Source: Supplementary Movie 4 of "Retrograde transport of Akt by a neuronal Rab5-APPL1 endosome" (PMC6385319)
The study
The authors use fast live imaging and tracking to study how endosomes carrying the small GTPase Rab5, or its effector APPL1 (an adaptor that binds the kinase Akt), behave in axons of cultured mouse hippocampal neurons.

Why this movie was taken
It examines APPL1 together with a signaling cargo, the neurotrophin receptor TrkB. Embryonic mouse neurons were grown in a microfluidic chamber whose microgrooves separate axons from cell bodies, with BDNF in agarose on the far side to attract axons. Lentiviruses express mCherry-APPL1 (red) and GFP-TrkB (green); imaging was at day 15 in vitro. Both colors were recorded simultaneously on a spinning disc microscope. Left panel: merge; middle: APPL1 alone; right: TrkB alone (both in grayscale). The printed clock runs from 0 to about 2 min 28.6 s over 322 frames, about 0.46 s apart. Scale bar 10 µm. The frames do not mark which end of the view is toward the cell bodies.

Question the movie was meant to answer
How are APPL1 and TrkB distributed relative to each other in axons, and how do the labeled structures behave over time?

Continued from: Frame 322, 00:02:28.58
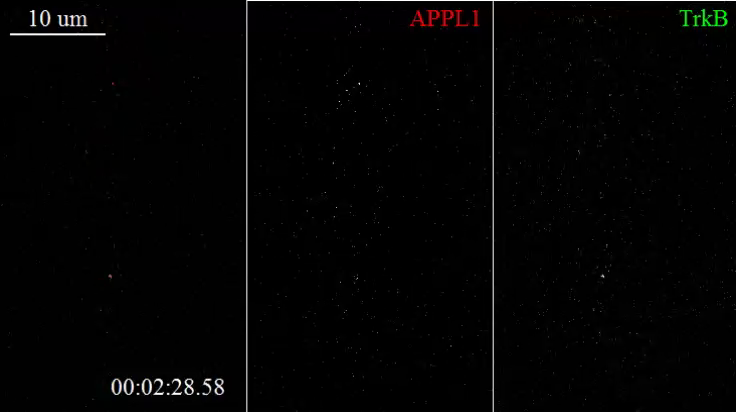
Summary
Axons move the BDNF receptor TrkB and the adaptor APPL1 on small membrane carriers that share cargo only partly. At 0 s, some compartments hold both proteins and others mainly one. Single-protein carriers make sustained, motor-like runs in both directions: APPL1 with little TrkB travels over 15 µm toward the crowded stretch at about 1 µm/s (3.7–27 s), an APPL1-poor TrkB carrier runs the other way at 0.7 µm/s (before 41.65 s), and another runs inward at roughly 1.5 µm/s (1:15–1:18).

Dual-labelled compartments mostly pause, creep and reverse. One forms where two endosomes meet (46 s) and moves 3 µm outward at 0.2 µm/s. Another migrates slowly, bursts at about 0.6 µm/s (1:40–1:42), stops, gains TrkB as a receptor compartment reaches it (1:56), then shuttles until about 2:22. This fits tethering or opposing motors. The isolated TrkB compartment repeatedly loses and regains detectable APPL1, and the two finally move outward together (2:06–2:26). Signals dim through the movie, with a field-wide TrkB drop near 1:31, so late disappearances are weak evidence of loss.

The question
The movie answers this in good part. APPL1 and TrkB overlap on a subset of compartments. Over the first 90 s, counting spots frame by frame, roughly 40–50% of the brighter APPL1 spots coincide with a TrkB spot and roughly a third of TrkB spots with APPL1. Only 5–10% of the APPL1 spots would coincide if one pattern were slid along the axons, so chance overlap is a minor part. These counts revisit the same few endosomes in one bundle and are not a population estimate. Shared movement at 19–31 s, 46–60 s and 2:06–2:26 supports real association.

Behavior is mixed: many structures stay near one place, while others run, pause or reverse in either direction. Unknown axon orientation, crowding and fading prevent assigning retrograde transport or showing signaling.

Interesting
First, APPL1 association with the isolated TrkB compartment appears reversible. APPL1 falls below detection by 17.6 s while TrkB stays bright, comes back as a dual-labelled spot merges (23 s), weakens as an APPL1 endosome recedes inward (31–38 s), and is clear again at 47.7–55 s. Arrival and departure of APPL1 endosomes explain some of these changes; the return at 35 s, with the departed endosome still visible elsewhere, suggests local recruitment too. I am fairly confident in the changes, but less in the mechanism. Photobleaching APPL1 on one compartment would help separate local exchange from vesicle delivery, with a third membrane marker to follow docking.

Second, dual-labelled compartments often moved more slowly (0.2–0.6 µm/s) than the fastest APPL1-rich or TrkB carriers (0.7–1.5 µm/s). Shared endosomes may be more tethered or carry balanced motors. Confidence is low, given few tracks and one fast APPL1 run with weak TrkB (1:29). Tracking many axons of known orientation, with acute dynein or kinesin inhibition, would test it.

Third, compartments meet and separate: one patch splits (about 25 s), and another forms at 46 s and moves on, leaving an APPL1 spot behind. These could be fusion and fission, or brief contacts that exchange receptor or adaptor, but overlap remains plausible and confidence is low. Super-resolution imaging, or photoactivating TrkB on one compartment and looking for transfer, would distinguish them.

